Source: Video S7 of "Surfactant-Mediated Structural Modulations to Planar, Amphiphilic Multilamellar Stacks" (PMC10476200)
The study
The authors mix the bilayer-forming phospholipid POPC with one of two zwitterionic, micelle-forming surfactants (DDAPS or the single-chain lysolipid O-Lyso-PC), dry the mixtures as films on solid supports, and study how the molecules organise when hydrated. No cells are involved. Most of the work hydrates films with water vapour at 98% relative humidity; this series of movies uses liquid water instead.

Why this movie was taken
It is one of nine hydration movies comparing POPC alone with different POPC:surfactant ratios. Here the dried film is POPC:O-Lyso-PC at a 1:2 molar ratio on glass, and 10 µL of deionized water is placed directly on top. Single-panel brightfield view, 20X air objective; no dye was added, so grey levels show optical contrast only, not a marker. White scale bar 20 µm. No clock is printed and the frame interval is not given; many of the 1037 frames are repeats. The paper does not identify the individual lines, spots or edges in view.

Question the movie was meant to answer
What, if anything, happens to the dried mixed film when liquid water contacts it?

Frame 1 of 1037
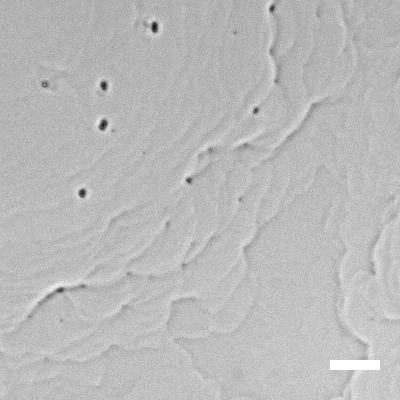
The film is a cell-free mixture of two lipids that share a phosphocholine headgroup but differ in shape. POPC has two chains and is roughly cylindrical, so it packs into flat bilayers. O-Lyso-PC has one chain and is wedge-shaped, so on its own in water it curves into micelles. At two lysolipids per POPC, the surfactant is in the majority. In other work, dried phospholipids usually form stacks of lamellae, and water entering between the headgroups swells them, often driving out myelin tubes or vesicles. Enough lysolipid can instead break bilayers into mixed micelles that disperse. The drop of water tests which tendency wins here, or whether the film stays put.

At this moment the film still appears to be a largely flat, layered solid. Overlapping scalloped edges run across it like terraces, probably steps where stacks of lamellae end and film thickness changes, since unstained lipid gives contrast only through refractive index and thickness. The smoother expanses between them could be uniform film or nearly bare glass. A few compact dark bodies, some sitting on the edges, may be lipid aggregates, pits or trapped air. No myelin tubes or vesicles are evident, but one frame cannot show whether water has already reached this region.

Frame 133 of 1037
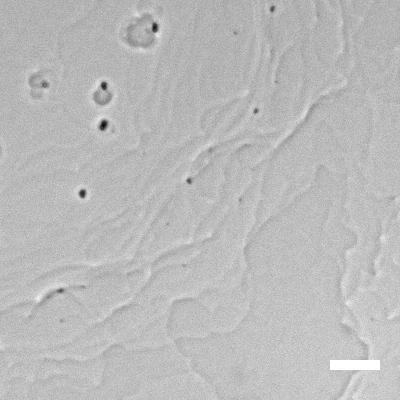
The film stays still for most of this interval, then rearranges late, probably because water, or humid air ahead of the drop, has reached it. Water slipping between the phosphocholine headgroups would loosen the lamellae and let them slide, spread or retract. The terrace edges do shift: the scalloped steps along the central band are redrawn as smoother, longer lines, and the rounded terrace at the right becomes ragged. Some edges that had been cusped at dark spots have pulled free, while the spots stay put, as if they were pinning sites fixed to the glass. The film is therefore more mobile than the "solid" I described at first.

Roundish patches, up to about 14 µm across, have also appeared beside three of the dark bodies. These may be water-filled blisters or locally thinned film nucleated at defects; brightfield cannot separate them. Several lower edges barely move, so the response is uneven. No myelin tubes or wholesale dissolution are visible.

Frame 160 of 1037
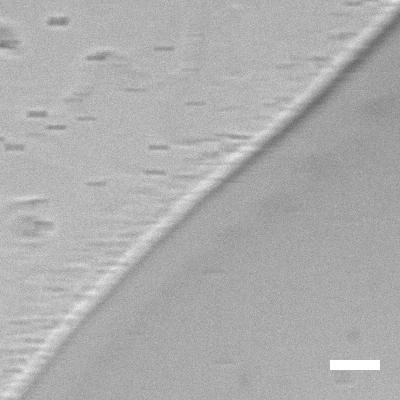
The film's hydration is probably graded, and its sharpest limit now comes into view. The stage brings it there, since the terrace pattern is replaced wholesale and the dark bodies smear into parallel streaks. Before that move, the original region changed only gently. Its terrace edges straightened a little further and the patches beside two dark bodies faded, as would fit thickness evening out in a softened film.

The new boundary separates terraced film from a nearly featureless area, and it bulges slightly toward the film, as the outline of a drop would. During a brief halt before the final streaking it also invades the film. It gains about 2 µm against fixed dark bodies and overruns several small spots beside it. This is probably water creeping forward, or the film's rim being removed as lipid disperses in mixed micelles.

Film within roughly 20 µm of the boundary is riddled with micrometre-sized dark spots, perhaps water pockets or condensed droplets. If the smooth area is the drop, vapour ahead of it better explains the earlier softening. No myelin tubes are visible.

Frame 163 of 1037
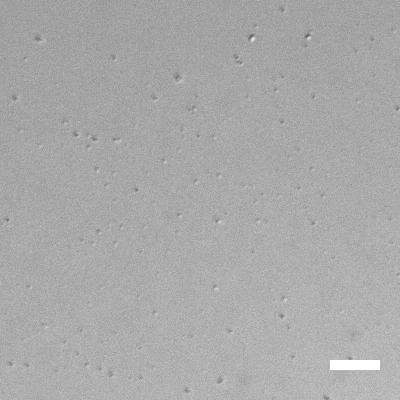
The lipid here has no visible stacked organisation: the terraces and the boundary are gone, leaving an even background dotted with separate bodies, mostly about 1–3 µm across. This is a change of place, not a dissolution we watched. The stage was moving a moment ago, the bodies are now sharp, and almost no time has passed.

The field is probably the smooth side of that boundary. If that side is the drop, excess water may have let the lysolipid-rich mixture break its lamellae into mixed micelles, which are far too small to resolve and would look like clear liquid. The scattered bodies could then be undissolved aggregates or POPC-richer vesicles, and the region is less empty than my last note implied. Bare glass with residue, or a uniform film with pits, would look much the same. Whether the bodies drift or stay pinned in later frames should help separate these. No myelin tubes are visible.

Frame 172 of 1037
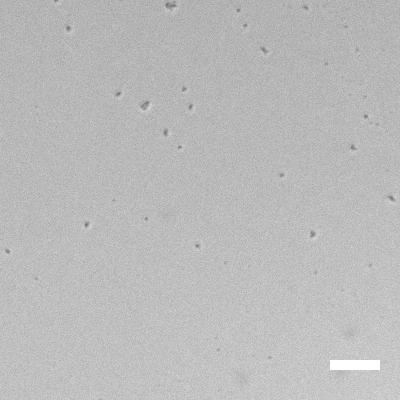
The lipid shows no reaction of its own here. The stage moves twice, in perpendicular directions, and the fields it reaches all lack terraces. If this is the drop, loss of visible lamellae is not just a local gap, which would fit the lysolipid-rich mixture dispersing into mixed micelles. Bare glass or a uniform film remains possible, because none of these places was seen before the water arrived.

The sparser bodies in this field probably reflect where lipid was left, not dissolution over time. Their motion partly answers my question about drift: as the stage slows, they shift together and keep the same spacing, so they are probably attached to the glass or film, though so short a move cannot exclude slow drift. The larger ones, up to about 5 µm, have irregular outlines, which favours aggregates, residue or pits over the free, round vesicles I suggested. No myelin tubes are visible.

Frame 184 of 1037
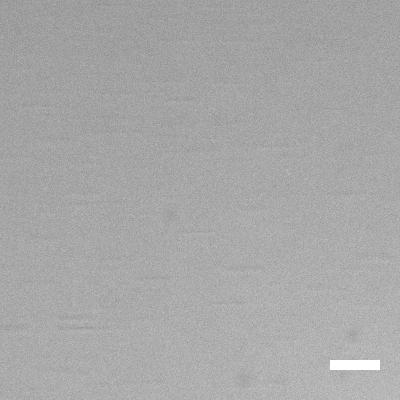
The lipid shows no change that can be credited to hydration here. The stage is still travelling, so each field is a new place, and by the end the bodies are smeared into faint parallel streaks. The clearest streaks have similar lengths, about 12–15 µm, so the bodies move together, as expected if they are held to the glass or film. So brief a smear cannot exclude slow drift.

The residue is patchier than the last field suggested. The places crossed carry denser scatters of micrometre-sized bodies, a rod about 6 µm long, and a roughly 15–20 µm patch of granular material with small bodies strung out beside it. That patch could be a lipid clump that water has partly broken up, leaving POPC-richer pieces while lysolipid leaves as micelles. It could equally be a drying defect, since its history was not seen. No terraces or myelin tubes are visible, but whether this is drop, bare glass or uniform film remains unsettled.

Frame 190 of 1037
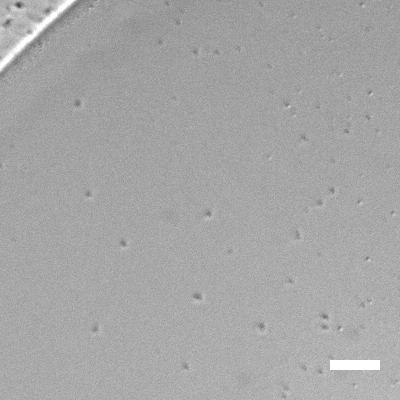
The lipid has now come into view at a sharp limit: a straight, bright-fringed edge separates the even field from brighter, textured material carrying dark bodies. The stage brought this edge in and then stopped, so it did not grow here. Such strong fringes need a steep step in thickness or refractive index, as at a water-air contact line or the rim of a thick lipid film. Whether it is the boundary seen before is unclear.

With the field nearly still, bodies on both sides shift together by about 0.8 µm, a last movement of the stage. The edge does not quite follow them: it gains about 0.4 µm on the textured material, so it is probably still creeping into the film. The bodies in the even field keep their spacing, which strengthens the case that they are attached. They are sparse near the edge and smaller and more crowded farther away, possibly because lipid was redistributed or dissolved unevenly, or simply dried that way. No myelin tubes sprout from the edge. Slow swelling or micelle loss would still be invisible.

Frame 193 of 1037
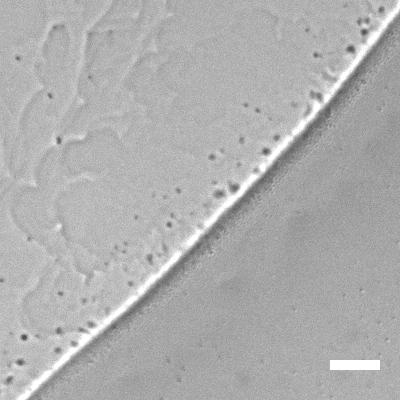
The lipid's terraced organisation survives right up to a sharp limit, because the stage has carried the view across the edge and the brighter material beyond it is scalloped film. This is therefore probably the same kind of boundary as the earlier one, again with micrometre-sized dark bodies crowding the first 20–30 µm of film. Those could be water pockets, condensed droplets or loosened lipid formed where water is most available, or clumps left by drying.

The edge is gently curved, not straight as I wrote. It bulges about 4 µm toward the smooth side, opposite to the boundary seen earlier. That weakens my reading of the smooth side as the drop, whose outline would normally bulge toward the film. The film's own rim, or water covering the terraces, now deserves equal weight, though a pinned contact line can bend locally.

Against landmarks in the film the edge gains about another 1 µm, and two bodies just inside it merge with its fringe. The terraces hold their shapes, and no myelin tubes or rapid dissolution are visible.

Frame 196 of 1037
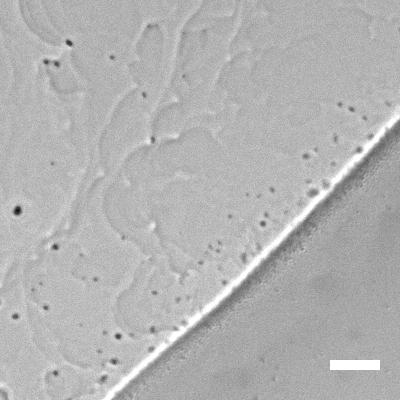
The lipid edge keeps moving into the terraced film. The stage carries the view sideways by almost 40 µm, but against landmarks fixed in the film the edge still gains about 1.5–2 µm. Several bodies just inside it are swallowed by the bright fringe, while another beside it fades.

The smooth side behaves in two ways. Residue well away from the edge keeps its spacing to bodies in the film, but fine grains in the band just behind the edge travel with it, by roughly 1–1.5 µm. Such grains are mobile, so that band is probably liquid or loosened lipid drawn along by the moving front, not bare glass.

This fits water replacing air as the drop creeps forward, or the film's rim being eaten back as the lysolipid-rich lipid leaves as micelles; the two may be coupled.

Ahead of it most terraces hold, but a cusp between two lobes seems smoothed, as if lamellae there had softened before the edge arrived. No myelin tubes grow out.

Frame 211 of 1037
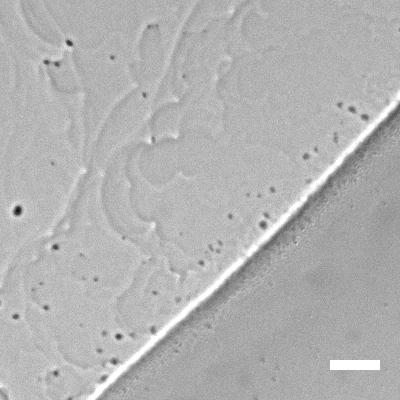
The lipid edge is now eating or wetting its way into the film steadily. The stage is at rest and the bodies far from the edge stay put, so the 4–5 µm advance is real. The edge moves smoothly, overrunning several bodies without visibly snagging on them.

Behind it, the grainy band widens by about 2 µm, yet its grains are not left behind. Those nearest the edge follow it at almost its own speed, while specks 25–30 µm back also move the same way, more slowly. Everything on that side is therefore being carried toward the film, as particles in a spreading liquid would be. This favours water there over bare glass. The grains may be lipid fragments released by the front.

Just ahead, a few surviving bodies darken and enlarge. This fits water pockets or condensed droplets fed by vapour from a nearby drop better than inert clumps, though swelling lipid is possible.

The terraces have also stopped holding: tens of micrometres ahead, steps slide and round into new lobes while many cusps and dark bodies stay pinned. The lamellae are therefore probably softening before the edge reaches them. No myelin tubes appear.

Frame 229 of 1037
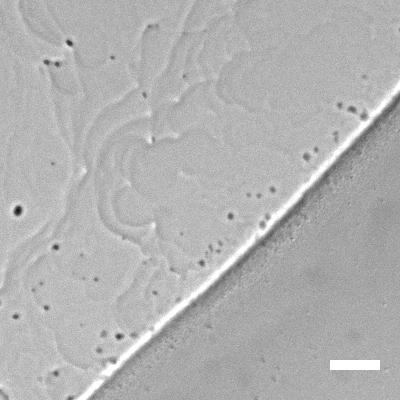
The edge keeps invading the film, but at about half its former pace: it gains roughly 2.8 µm, against 4–5 µm over the previous, slightly shorter stretch of frames. Distant bodies in the film stay put, so this is real movement. The grains behind it again follow, by about 2.5–2.8 µm close to the edge and less farther back, as if liquid were still being drawn toward the film.

The bodies respond according to distance. One roughly 15 µm ahead darkens and enlarges, whereas the large one now touching the fringe shrinks and pales. That fits vapour-fed pockets or droplets that grow, then drain into an arriving water line, although lipid clumps dissolving would look similar. The fringe is now notched where it overruns bodies, so my earlier "without visibly snagging" was too strong.

Deeper in, the terrace steps bow away from the front between cusps that stay pinned, and a new rounded lobe opens inside an older one. The softened lamellae are probably flowing in successive layers, spreading or retracting, ahead of contact. No myelin tubes appear.

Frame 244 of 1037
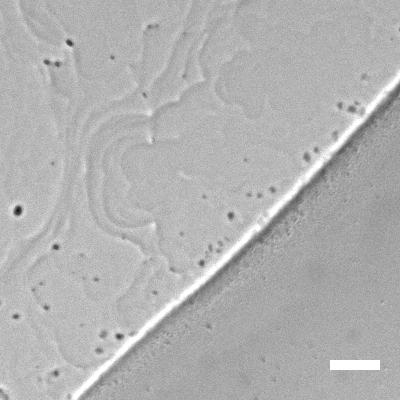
The edge keeps invading the softened film, gaining about 2 µm while distant bodies stay fixed. Its pace has dropped only slightly since the last stretch. The grains behind it travel with it, by about the same 2 µm.

Ahead of contact, the film is probably taking up water. At least two small dark bodies appear about 20 µm inside smooth film, and another joins the cluster near the fringe. Growth from nothing favours newly nucleated water pockets or condensed droplets over clumps left by drying, although lipid separating out locally is possible. The pair that was touching the edge pales and is absorbed into the fringe, repeating the grow-then-drain sequence.

Deeper in, the terraces move away from the edge in nested steps. Two inner lobes merge as the cusp between them disappears, and a farther cusp is smoothed, while others stay pinned. This looks like layered lamellae flowing and relaxing around defects, without wholesale dissolution there. No myelin tubes appear.

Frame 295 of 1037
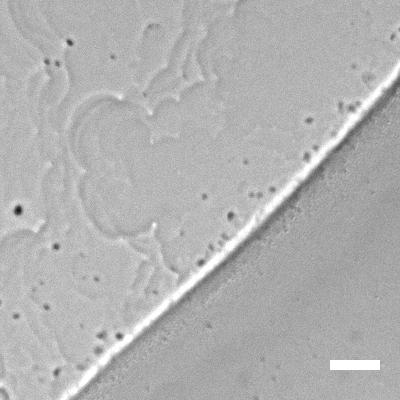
The film's interior rearranges more than its edge this time. The edge gains only about 2 µm over a much longer stretch of frames, so it has slowed to roughly a third of its previous pace. Water entry or lipid removal at the front may be limited by pinning or by material accumulating there.

Deeper in, the steps first creep and become wavy, then change abruptly near the end. The nested inner lobes vanish into one broad two-lobed terrace, while steps farther from the edge break into smaller scallops, one cusp now sitting where a small dark body was. Softened layers probably slide until defects pin them, then release together. A gap in recording could exaggerate the suddenness, although the edge does not jump with them.

About 13 µm ahead of the edge, a dark body appears in smooth film, enlarges and then holds its size. This supports local nucleation of water pockets or droplets, though separated lipid remains possible. No myelin tubes appear.

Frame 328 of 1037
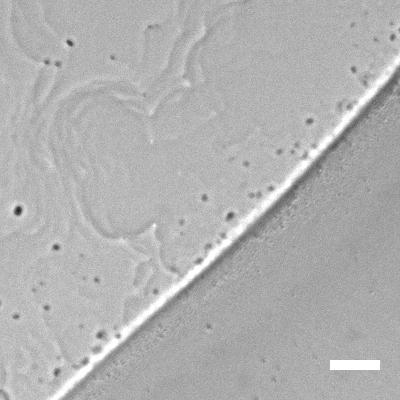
Water is probably still entering the film ahead of the edge: several small dark bodies appear one after another about 10–20 µm into smooth film, and a few faint ones beyond them darken. Once formed, they stay put. Bodies reached by the fringe instead pale or shrink, repeating the grow-then-drain pattern. Water pockets or droplets still fit best, though separated lipid is not excluded.

The edge picks up again, gaining about 2 µm in fewer frames than its last 2 µm, and the grains behind it move with it. The notch where it overran bodies smooths out, suggesting a mobile line that relaxes after local pinning.

Deeper in, the terrace steps no longer move only outward. The upper lobe first draws back by about 5 µm, then swells out again by roughly 10 µm, and is retracting as the interval ends. Cusps, including the one near the largest body, vanish and re-form with these swings. The cusp between the two lobes holds until late, then gives way to long, nested curves. Softened lamellae thus seem to slip between pinning sites in either direction, so pinning there is temporary. No myelin tubes appear.

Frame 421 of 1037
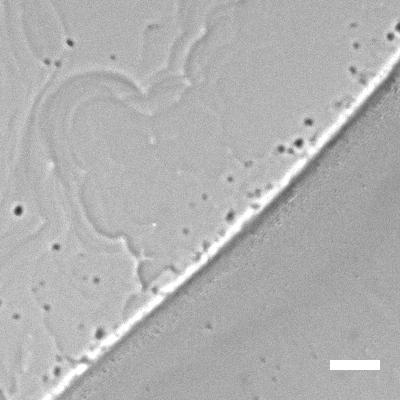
The softened lamellae keep spreading away from the water-side edge and re-pinning, though not in one direction throughout: the upper lobe finishes drawing back early, waits, then advances. The edge meanwhile has nearly stalled, gaining only about 1–2 µm over a much longer stretch of frames than last time. The lower cusp of the terrace lets go early, leaving its bright speck behind, so the speck is probably a fixed defect. The freed step then catches on new points closer to the edge and sharpens into dark scallops, probably as several lamellar steps bunch together. The other steps simplify into broad nested arcs.

Behind the edge, the grains still drift toward the film, by about 2–3 µm, now slightly faster than the edge itself. Liquid there is therefore probably still flowing toward a nearly pinned front, as evaporation from a drop's rim can drive. The grainy band also grows fainter, so some of it may be dissolving into micelles.

Small bodies just ahead grow in places and one new body appears and darkens, all without sliding, but two about 10–15 µm from the edge fade before contact. Pockets or droplets may thus exchange or lose material, not only drain on contact. No myelin tubes appear.

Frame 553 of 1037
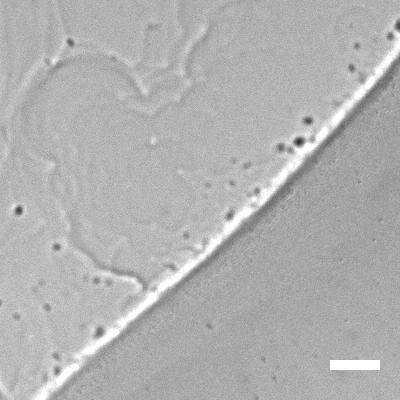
The softened film keeps shifting layers away from the water-side edge. A domain inside the terraces grows as its bounding steps glide outward, much faster than the edge, which gains only about 1–2 µm. The lower step swings through roughly 15 µm about an anchor beside the fringe, its scallops releasing one after another. The left lobe also bulges outward until it catches on a pair of dark bodies, while the cusp at its top holds throughout. This looks like swollen lamellae sliding over one another, though whether the domain is thicker or thinner is unclear.

The growth is not steady. Late in the interval the lower step pulls back by roughly 5–10 µm, straightening as it does, and the upper steps draw back with it; both then move out again. Steps on opposite sides of the domain retreat together, so something shared, such as the film's water content, probably drives them.

One bright speck left inside the domain fades, so at least that one was probably softening lipid, not the permanent defect I proposed. A new dark body appears ahead of the lower step, consistent with continuing water uptake, while some near the edge fade or are overrun. No myelin tubes appear.

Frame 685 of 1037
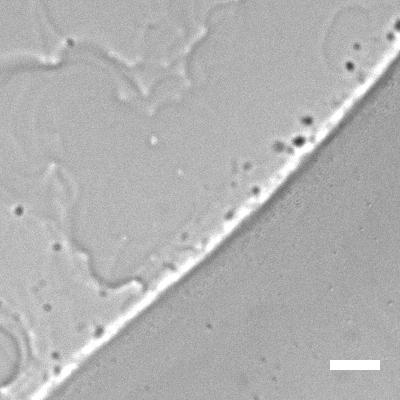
The film's domains now advance and retreat together, while the water-side edge has practically stalled, gaining less than about 1 µm. The large domain first creeps outward, then its lower and upper steps surge out, pull back, surge again and start another retreat as the interval ends. Its left lobe breaks past the pair of dark bodies that held it and leaves the view, while the upper cusp still holds.

A second domain, farther along the edge, keeps the same rhythm. Its rounded rim swells inward by roughly 8 µm, retreats into cusps, then swells again as nested steps. Separate domains moving in step, in different directions, cannot be stage drift. They probably share a driver, such as changing humidity or evaporation altering the film's water content.

The grains behind the edge join in: they pause or back off as the domains swell and run toward the film as they shrink. That ties the film to a mobile, probably liquid, smooth side.

The lower step overruns one small body and pushes another 4–5 µm, so that body is loose, as a water pocket or droplet would be. A faint rounded outline also appears around dark bodies close to the edge. No myelin tubes appear.

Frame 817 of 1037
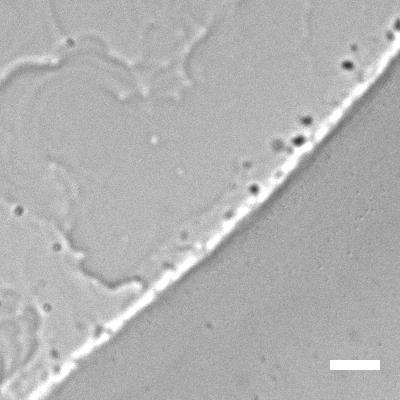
The lamellar steps keep swinging back and forth over the same places, with little net spread, while the water-side edge stays essentially stalled. The interval opens with a shared retreat: the lower step pulls back by about 5 µm into a sharper corner near its anchor beside the fringe, and the neighbouring domain farther along the edge draws back into cusps. Both then move out again and continue in smaller swings, the neighbour rounding its rim as it advances and cusping as it withdraws. It ends as crowded, wavy nested steps. The rims can be followed continuously out and back, so these are reversing steps, more than fresh layers sliding past the same pinning sites. My picture of steadily growing domains was therefore too simple.

Behind the edge, the grains drift nearly 2 µm farther toward the film, most of it while the steps are drawn back, and more distant specks move farther still. Liquid thus probably keeps flowing to a pinned front.

The faint outline near the edge opens into a line farther inside the film, and one body beside the fringe enlarges, consistent with local water uptake. The fringe becomes broken into segments, perhaps from uneven pinning or lipid loss, though focus could contribute. No myelin tubes or wholesale dissolution appear.

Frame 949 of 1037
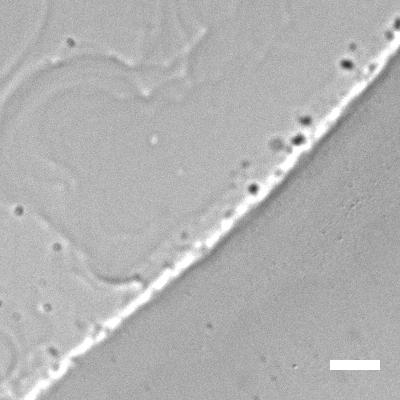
The swollen lamellae hold as bunched steps for about the first half of this interval, then retreat together and come apart. The heavy lower step keeps its cusps at first; then part of it pulls back, fans into several fine, roughly parallel lines and finally settles as a shallow arc, still anchored beside the fringe. The upper terrace splits into fine lines at the same time before re-forming as nested arcs, freeing itself from one dark body while a lower cusp holds. The neighbouring domain farther along the edge also withdraws then, leaving its area nearly clear until a faint rounded outline returns. This splitting supports my idea that a strong step is several stacked layers held together, but the layers still move back as a group.

The water side responds to the same retreat. Its grains, still or slightly backing off before, run toward the film by 1 µm or more, farther at a distance, and the edge, otherwise stalled, creeps roughly another 0.5 µm. Film and liquid are therefore coupled, perhaps through drying that draws water from the film and liquid to the rim; that cause is a guess. A dark body becomes distinct beside the edge's far end, possibly more local water uptake. No myelin tubes appear.

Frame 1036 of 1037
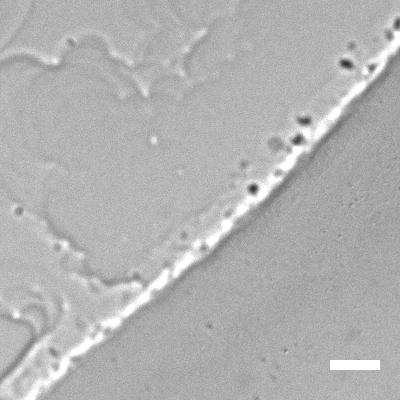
The swollen lamellae are still catching and releasing as the movie ends, so the smoother curves of the last note were only a pause. The lower step switches between smooth and scalloped more than once. The upper terrace swings its far arm outward by roughly 15–18 µm, then bunches into cusps around a dark body. The neighbouring domain repeatedly fills with nested arcs and pales, ending as a heavy cusped step around a smooth interior. In the last few frames all three turn from smoother to jagged together, another sign of a shared push against lasting pinning sites.

The water-side edge does not measurably advance, and most large bodies beside it persist; one within the fringe darkens, perhaps by taking up water. The specks on the smooth side now mostly hold their places, so the earlier flow toward the film has largely stopped.

Overall, water contact probably made this lysolipid-rich film fluid without causing wholesale loss here. Micelle formation at the edge remains inferred, and no myelin tubes appeared in the fields examined.

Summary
POPC's two chains favour flat bilayers, while the majority lipid, single-chain O-Lyso-PC, favours micelles. The dried film keeps a layered look, with terrace edges probably marking steps in stacked lamellae (frame 1). By frame 133 those edges have shifted, so the film is already mobile, probably softened by water or vapour. Frames 148–190 are mostly stage travel and show places, though during one halt (153–159) a boundary gains about 2 µm on the film. From about frame 193 a bright edge lies between terraced film and a smooth side. It advances about 17–20 µm into the film after frame 197, fastest before about frame 211, then slows and nearly stalls after about frame 553. Grains on the smooth side drift the same way until about frame 950, so that side is probably water. Small dark bodies, possibly water pockets, appear ahead of the edge, and several fade on contact. Deeper in, steps first spread outward (196–295), then swing back and forth between pinning sites until the end (frame 1036). No clock or frame interval is given, so only frame order is known.

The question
The movie answers this partly. Something clearly happens: the film reorganises. Terrace edges move between frames 1 and 133, the edge invades the film (153–159 and 190–421), and lamellar steps keep rearranging while the edge is stalled (553–1036). Neither myelin tubes nor wholesale dissolution appears in the fields examined, so the terraced film becomes fluid but persists ahead of the water. What the lipid becomes on the smooth side stays open, because mixed micelles are too small to resolve and the area was not seen before wetting. In the companion movie of the 1:1 film, the field turns within about 50 frames into crowds of round and tubular bodies; none appear here. In the POPC-only movie a bright line also sweeps across terraced film, so a moving front alone does not require lysolipid. These are single movies of different places, so they do not establish how the ratio acts.

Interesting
First, from about frame 421 separate domains advance and retreat in step. The grains behind the edge follow the same rhythm, pausing or backing off as domains swell and running toward the film as they shrink. The synchrony is measured and is not stage drift; the cause is a guess. Changing humidity or evaporation could drive it. Cycling the humidity while measuring step heights by interferometry would test this.

Second, dark bodies appear and grow roughly 10–20 µm ahead of the edge, and several pale when it reaches them. They may be water pockets fed by vapour that drain into the drop. I am moderately sure of the sequence but not of their identity. A water-soluble dye, labelled lipid or Raman imaging could separate water from lipid.

Third, the edge slows and its fringe breaks into segments, yet grains keep arriving behind it, by nearly 2 µm between frames 685 and 817 while the edge gains under 0.5 µm. Evaporation at a pinned rim could draw liquid there, and POPC enrichment could help pin it. I am sure of the motion only. Timed imaging in a sealed, humid chamber, with both lipids labelled, would help decide.

